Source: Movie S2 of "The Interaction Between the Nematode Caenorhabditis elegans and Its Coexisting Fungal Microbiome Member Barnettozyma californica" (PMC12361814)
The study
The authors isolate a yeast, B. californica strain MYf642, from a laboratory compost mesocosm containing C. elegans. They offer it to worms alone or mixed with the usual laboratory bacterium E. coli OP50, study colonisation, population growth and behaviour, and sequence the yeast genome.

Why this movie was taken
It documents the feeding behaviour of C. elegans with B. californica MYf642, alongside separate staining and colony-count experiments. It is a single-panel, transmitted-light-type view of one worm, with no visible labels, clock or scale bar. The orange tint is not explained and no fluorescent marker is described for this movie. The granular patches and small clumps around the worm are presumably the yeast, but nothing in the frames labels them. Worm strain, age, magnification, time on the yeast and frame interval are not stated; about half of the frames are duplicates. Movies S1 and S2 share one caption, so which part of it each movie shows is unsure.

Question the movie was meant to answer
How does the worm behave among the yeast, and what, if anything, happens to yeast cells at or inside its body?

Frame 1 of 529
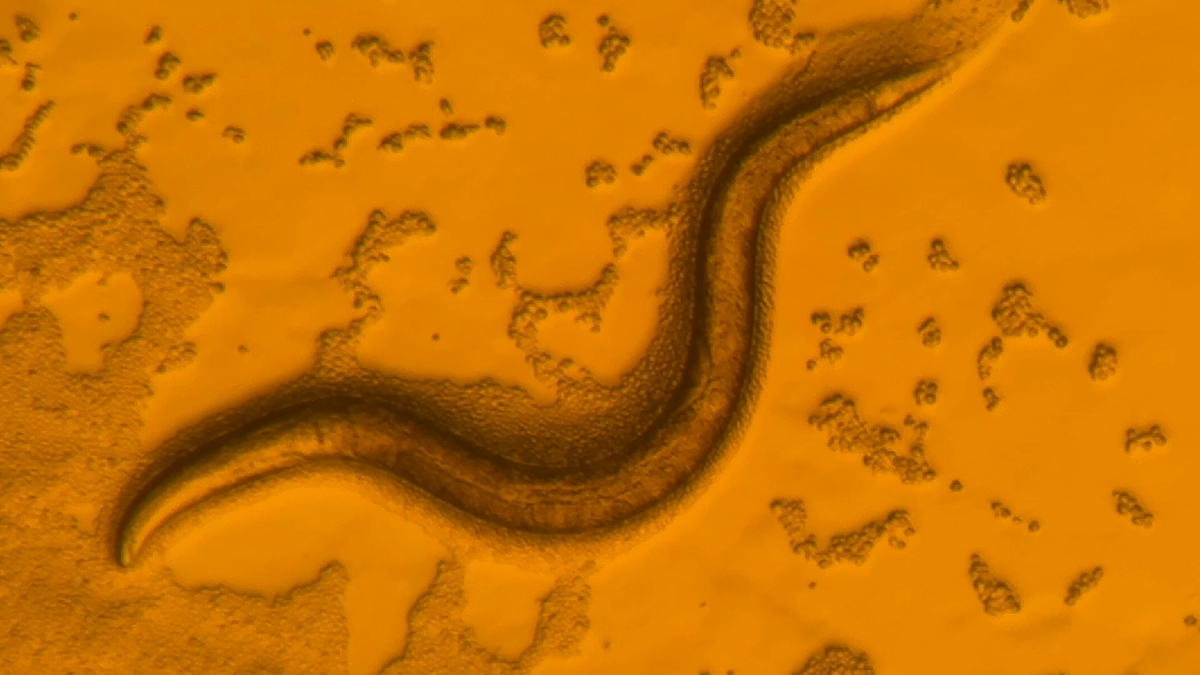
A single *C. elegans* lies among what is presumably *B. californica*, with its blunter, clearer end, probably the head, at the edge of a dense lawn of cells and its long, tapering tail trailing through sparser clumps. The worm crawls by passing alternating dorsal and ventral muscle contractions along its body, pushing against a pressurised, cuticle-covered skeleton; its smooth S-shaped posture fits that gait, though one frame cannot show whether it is moving.

In other work, the worm feeds by rhythmic pumping of its muscular pharynx, which draws in suspended microbes, expels liquid, and passes trapped cells to the grinder in the terminal bulb, which breaks them before they enter the intestine. Yeasts are much larger than *E. coli*, so mouth size, clumping and the tough cell wall could all limit eating. The movie can therefore probe whether the worm stays among the yeast, takes cells in, and crushes them or passes them intact.

At present the anterior is fairly translucent and the midbody darker, as expected where granule-rich intestine begins, but that darkness does not identify ingested yeast. Granular material crowds along both flanks, probably cells gathered in the water film that holds the worm to the agar. Contact is clear; swallowing is not yet shown.

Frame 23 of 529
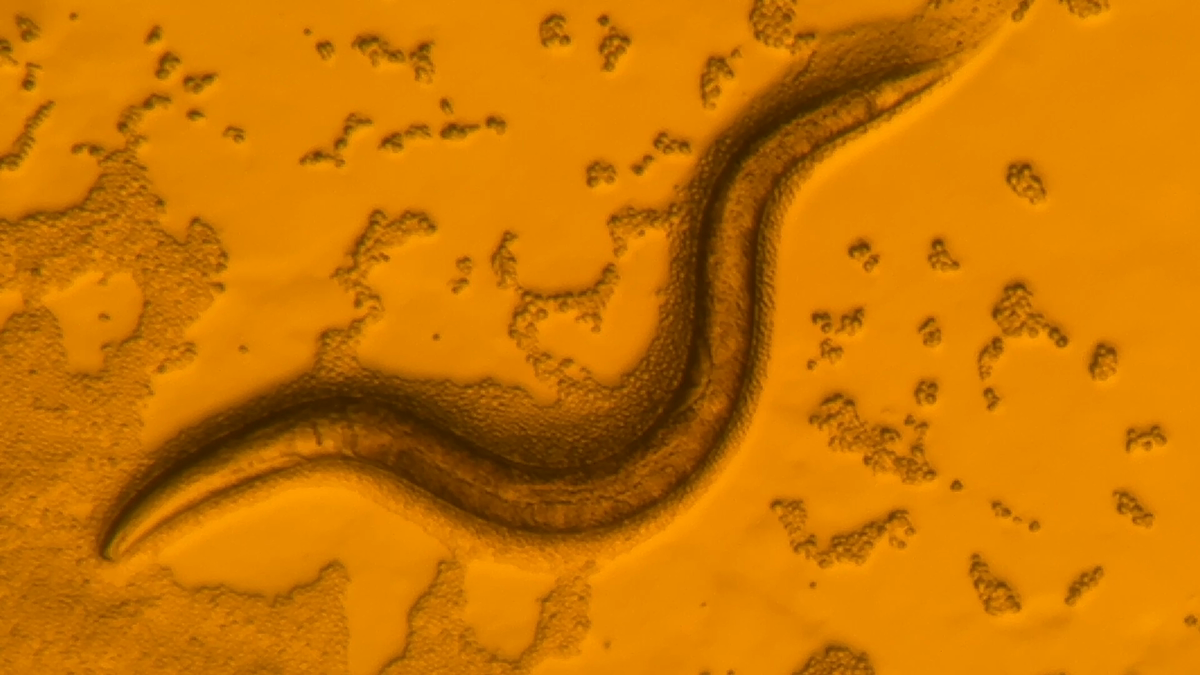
The worm is moving its head while the rest of its body stays parked, so it is probing locally rather than crawling, and it is pumping its pharynx throughout. The sharply hooked anterior straightens and reaches a little further into the presumed yeast lawn over roughly the first half of the interval, then bends slightly back at the tip, while the midbody bends and tail hold their positions. Neck and head muscles are controlled by finer motor circuits than the body wall, so *C. elegans* can sweep its nose while the trunk is still. In other work, such movements bring the mouth and its sensory endings to new food, and slow or paused locomotion is common on food.

A dark mark behind the clear anterior, where the terminal bulb should lie, rocks and recovers about four times, once every five to six frames, as the grinder does when the bulb muscle contracts. This regular beat is feeding movement, but no cell is seen entering the mouth, and the surrounding clumps stay put.

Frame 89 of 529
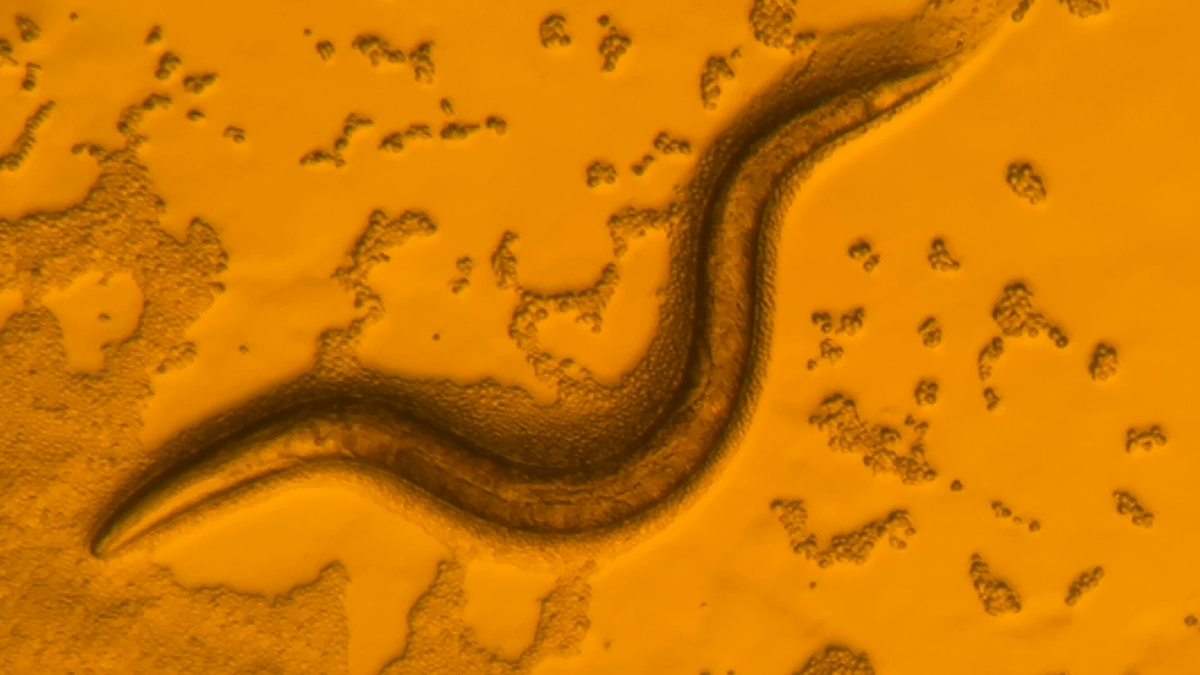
The worm keeps probing the presumed yeast with its nose while its trunk stays parked and its pharynx keeps pumping. The anterior tip curls and straightens again about three times, ending partly extended, with one curl roughly every 26 frames. Because the neck and midbody bends hold still, this is probably local foraging by the head muscles rather than the front of a crawling wave. In other work, RMD motor neurons, with touch-sensitive IL1 and OLQ neurons in the nose, shape such movements, which let the mouth area sample new cells without moving the body.

The grinder in the terminal bulb rocks once about every 5.6 frames, roughly twelve times here and four to five times per nose curl, so pumping has its own rhythm and is not a by-product of bending. Granules in the posterior gut twitch at the same rate, probably because each pump nudges the fluid in the lumen. The gut therefore holds mobile particles, but they cannot be identified as yeast. No cell visibly enters the mouth or travels down the pharynx, and the lawn at the nose is not noticeably cleared, so ingestion remains unproven.

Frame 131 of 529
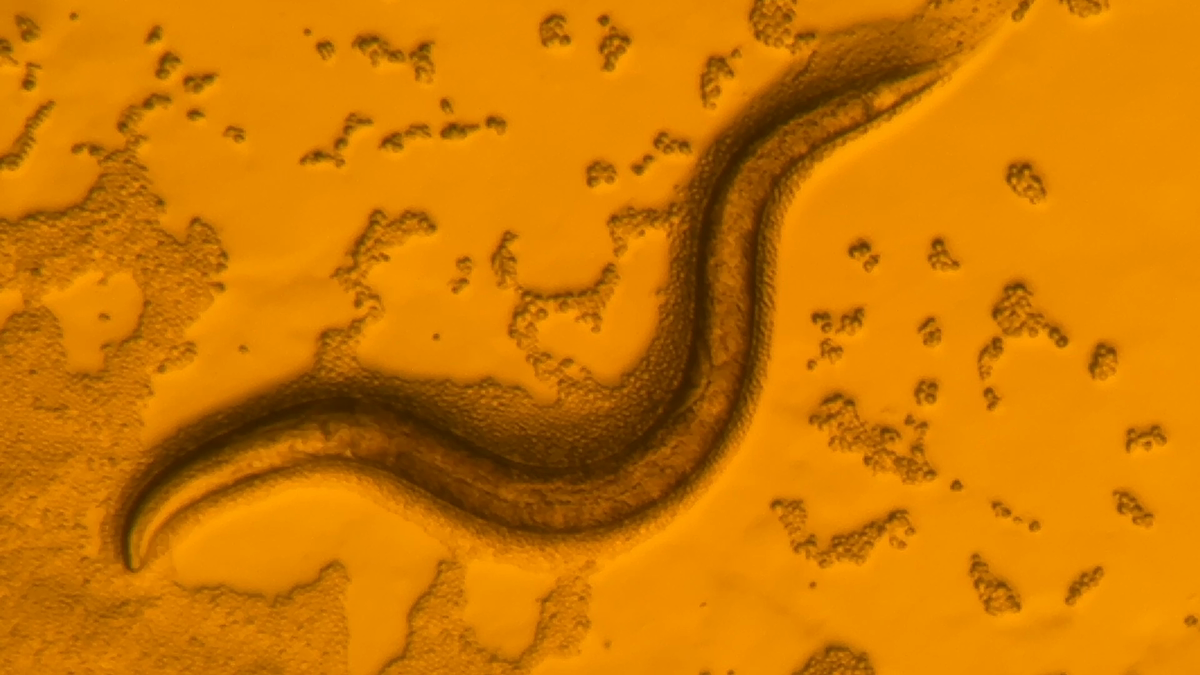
The worm now makes one slower, deeper head bend instead of another quick series of nose flicks. Its nose first tips slightly outward, then sweeps steadily the other way until the whole clear pharyngeal region is arched and the tip points across the lawn edge. Muscle on the inside of the curve is probably shortening while the opposite side relaxes. The trunk and tail stay parked, so the drawn-in nose comes from bending, not backward crawling. In other work, SMD motor neurons facilitate head bending (PMC4854516), whereas RMD neurons contribute more to rapid flicks; which act here is unknown.

A narrow bare strip opens along the outer side of the bent head, beyond a rim of cells that stays against the cuticle, so the water film probably carries cells with the head as it moves. A pale spot was already there at the start.

The grinder keeps its beat of one contraction every five to six frames before and during the bend, so pumping continues while the head sweeps. No swallowed cell is visible.

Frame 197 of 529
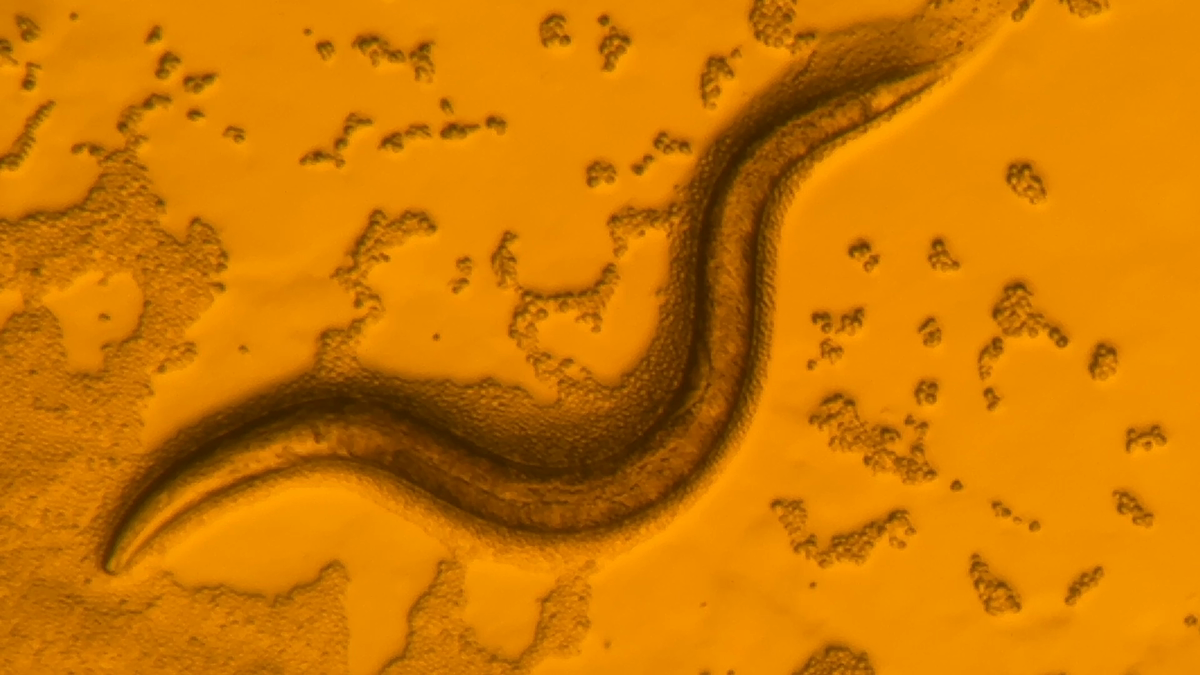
The worm holds its deep head bend briefly, curling the tip a little further, then releases it in one quick swing that carries the nose back outward into the lawn. The head muscles then make only small corrections, a slight re-curl and a partial re-extension, around a moderately bent posture. The release probably combines relaxation of the shortened inner muscle, contraction of the opposing muscle and recoil of the pressurised, cuticle-bound body; the movie cannot separate these. Trunk and tail remain parked, so the worm has returned from a large sweep to local probing without converting that bend into crawling.

The grinder beats about twelve times, at the same interval of five to six frames, through the bend, the swing and the quiet period after it. Bending therefore cannot explain the movement of the terminal bulb: the pharynx is pumping steadily.

As the head swings out, its film of cells largely covers the bare strip beside it again. The presumed yeast at the mouth remains in place, with no visible clearing and no swallowed cell.

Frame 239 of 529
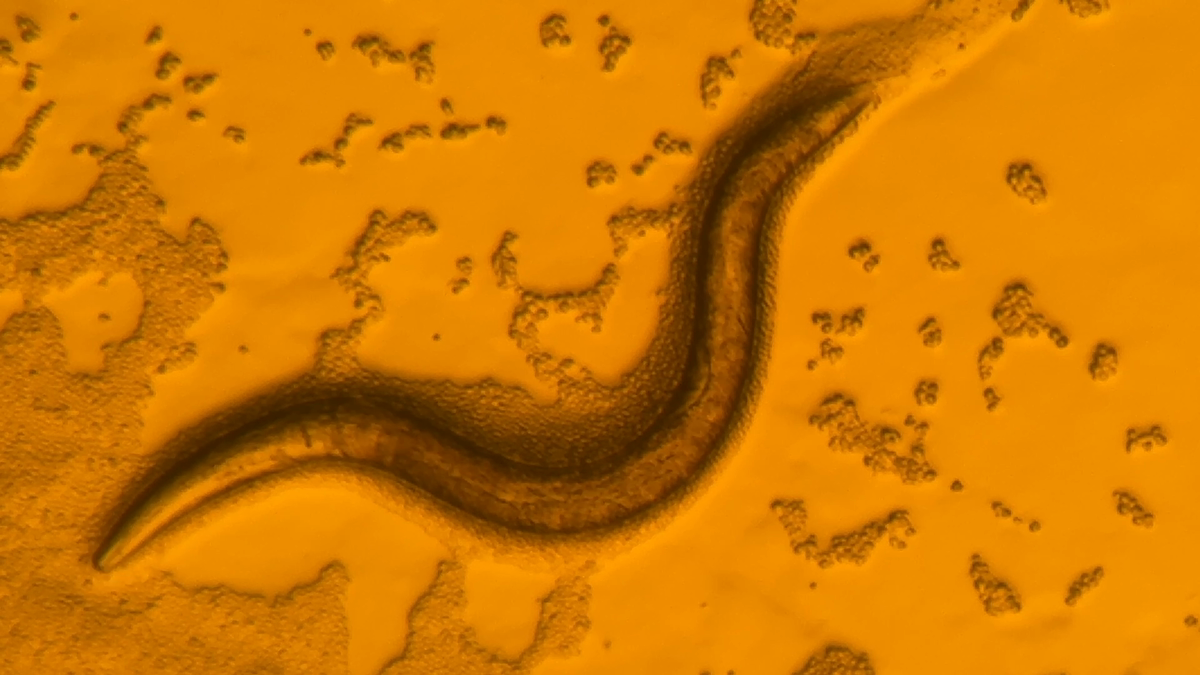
The worm now shortens its rear while its midbody holds position, which is probably the posterior body contraction that opens the defecation motor program. The tail stays still at first, then from about frame 204 draws steadily toward the midbody, and the intestine in front of it bunches up. As it does so, granules inside the posterior gut stream headward past the slower-moving gut wall, at roughly half a per cent of body length per frame. The contraction is therefore squeezing luminal contents forward. The nose hardly moves until a small extension at the end, too little for forward crawling to explain the tail's travel.

In other work, a calcium rise in the intestine makes its cells release protons through the exchanger PBO-4. These open PBO-5/PBO-6 channels on the overlying posterior muscles, which contract (PMC4657007). Head contraction and expulsion follow, but neither is visible yet.

The pharynx keeps pumping at its earlier rate. Granular cells remain where the tail lay, probably left in its film rather than expelled. The gut clearly holds mobile particles, but none can be identified as yeast.

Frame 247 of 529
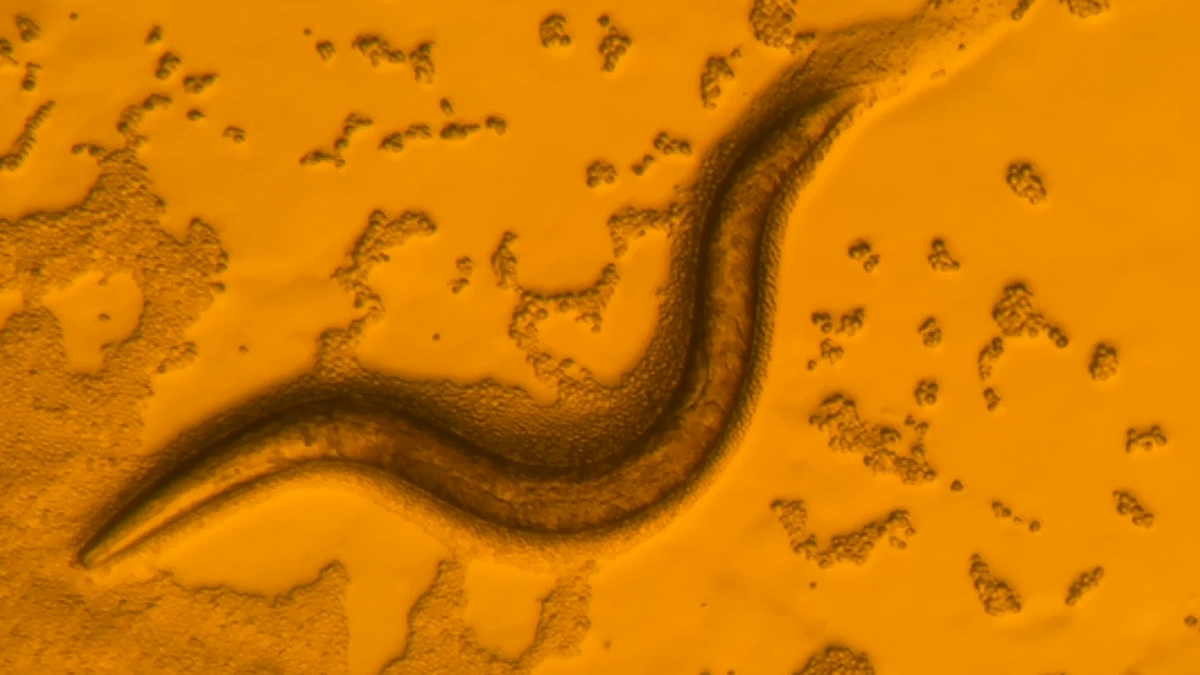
The worm finishes shortening its rear while its front end extends, as expected if posterior muscles are squeezing fluid and gut contents toward the head. The tail draws in a little further and shows no recovery, by now about 6% of body length short of its starting position. The headward stream of granules in the posterior gut slows and stops as the rear reaches its shortest, so the contents and the contraction halt together. The nose advances steadily, the anterior straightens and the terminal bulb shifts slightly headward. Because the body is a closed, pressurised tube, shortening at one end could help lengthen the other, although unbending by the head muscles also carries the nose forward.

Gut tissue in the midbody does not move, so forward creep of the whole worm is a poor explanation for the tail's withdrawal, and posterior contraction is the better one. In other work, worms relax both anterior and posterior bends at this step (PMC4657007). Neither head retraction nor expulsion from the anus is visible. Presumed yeast stays in the film behind the tail, and no cell visibly enters the mouth.

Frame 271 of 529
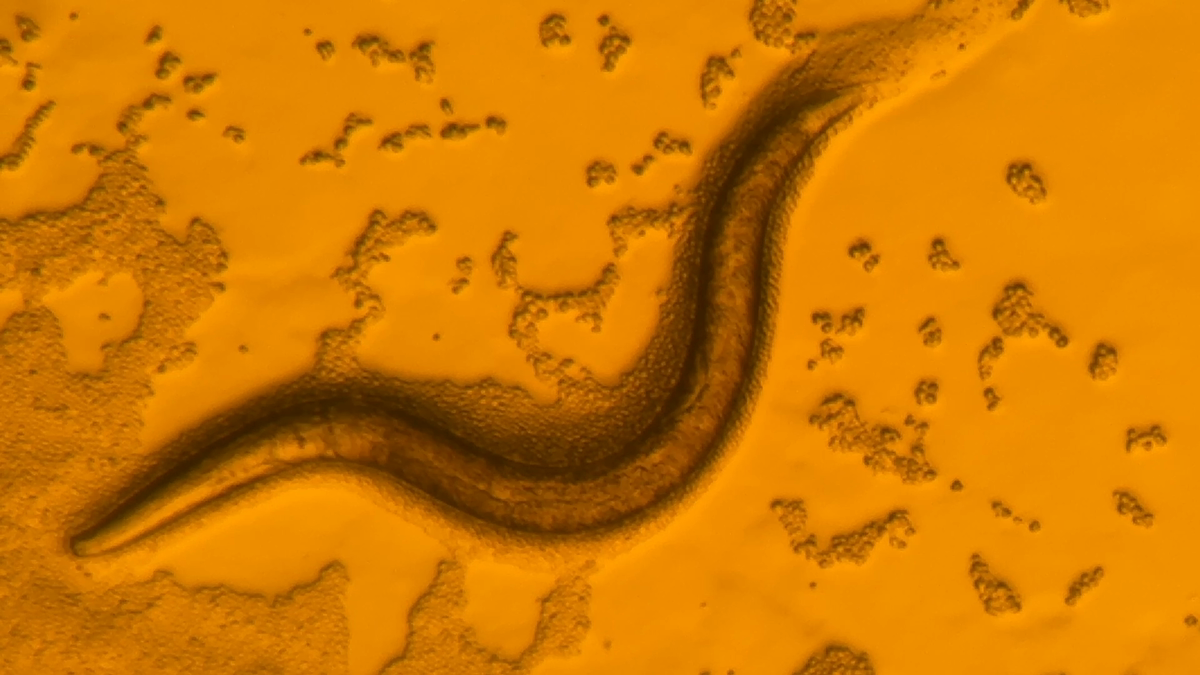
The worm's posterior muscles hold their contraction while the gut contents begin to run back. The tail keeps close to its drawn-in position, leaving a longer, clearer taper behind the gut. Granules in the posterior lumen stay still until about frame 262, then stream tailward past a gut wall that hardly moves, the reverse of the earlier flow. Body roll could not carry granules along the lumen in this way. Pressure in the rear is probably falling, so fluid pushed forward returns before the body wall visibly lengthens.

The nose creeps outward, then makes a small sideways bend and reach late in the interval, resembling the earlier local probing. It does not retract as anterior contraction would require, and no material leaves near the anus. The pharynx beats about five times at its usual interval. A contraction that pushes gut contents forward and then lets them back fits the opening step of the defecation program, although its later steps are not shown here. No swallowed yeast is visible.

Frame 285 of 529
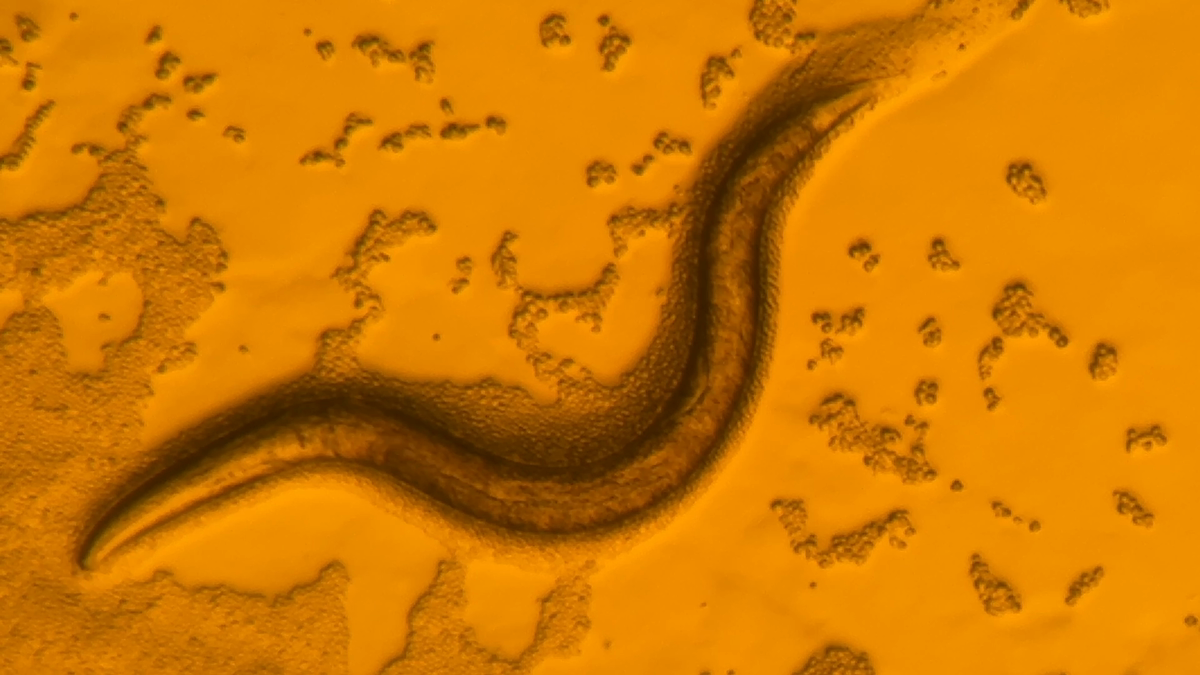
The worm's rear begins to regain length, so its posterior muscles contracted and are now relaxing. The tail stays drawn in for most of the interval, then extends back along its own track near the end, while the midbody bends hold position. Stretched cuticle and internal pressure probably help restore the taper. Granules in the posterior gut stream tailward at their fastest so far, about as quickly as they were driven forward, and the back of the gut changes outline near the clear tail. The contents are therefore being drawn back into the space reopened by the relaxing rear.

The nose meanwhile curls inward near the end. This is a head bend rather than anterior contraction, because its movement is mainly sideways and the terminal bulb keeps its forward position instead of being pulled tailward. Pumping continues unchanged.

A defecation motor program is now the best explanation for the rear's behaviour, but nothing visibly leaves near the anus and no yeast is seen entering the mouth.

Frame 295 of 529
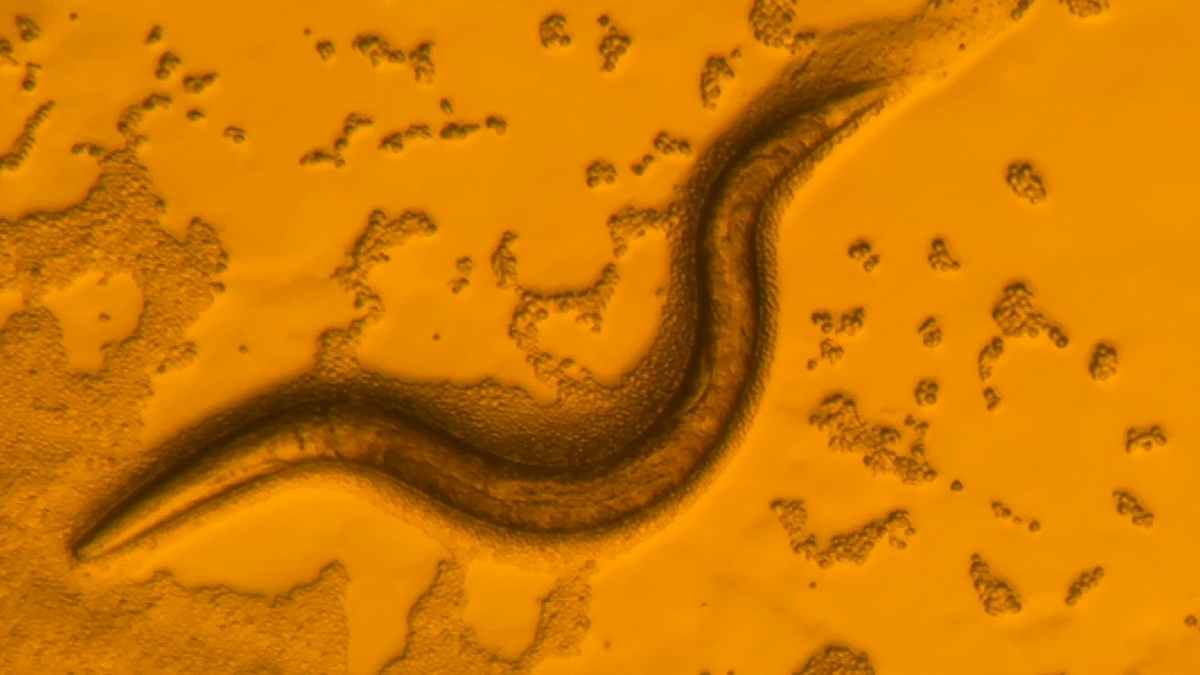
The worm's rear continues to relax and lengthen, and its head then uncurls, so its two ends move apart. The tail extends a little further back along its own track, and the blunt end of the intestine shifts tailward with it. The nose stays curled until late in the interval, then straightens and reaches outward into the presumed yeast. These opposite movements argue against the whole worm slipping backward, and favour recovery from a posterior contraction, with internal pressure and cuticle recoil probably helping. Unbending of the head could account for the nose's advance by itself.

Granules in the posterior lumen finish their tailward run early in the interval and then move only with the gut wall, so most of the displaced contents have returned before the rear is fully re-extended. A pale streak along the inside of the rear bend becomes clearer, perhaps from these shifting contents or a slight body roll. Nothing is visibly expelled near the anus, so a complete defecation cycle is not shown. No yeast is seen entering the mouth.

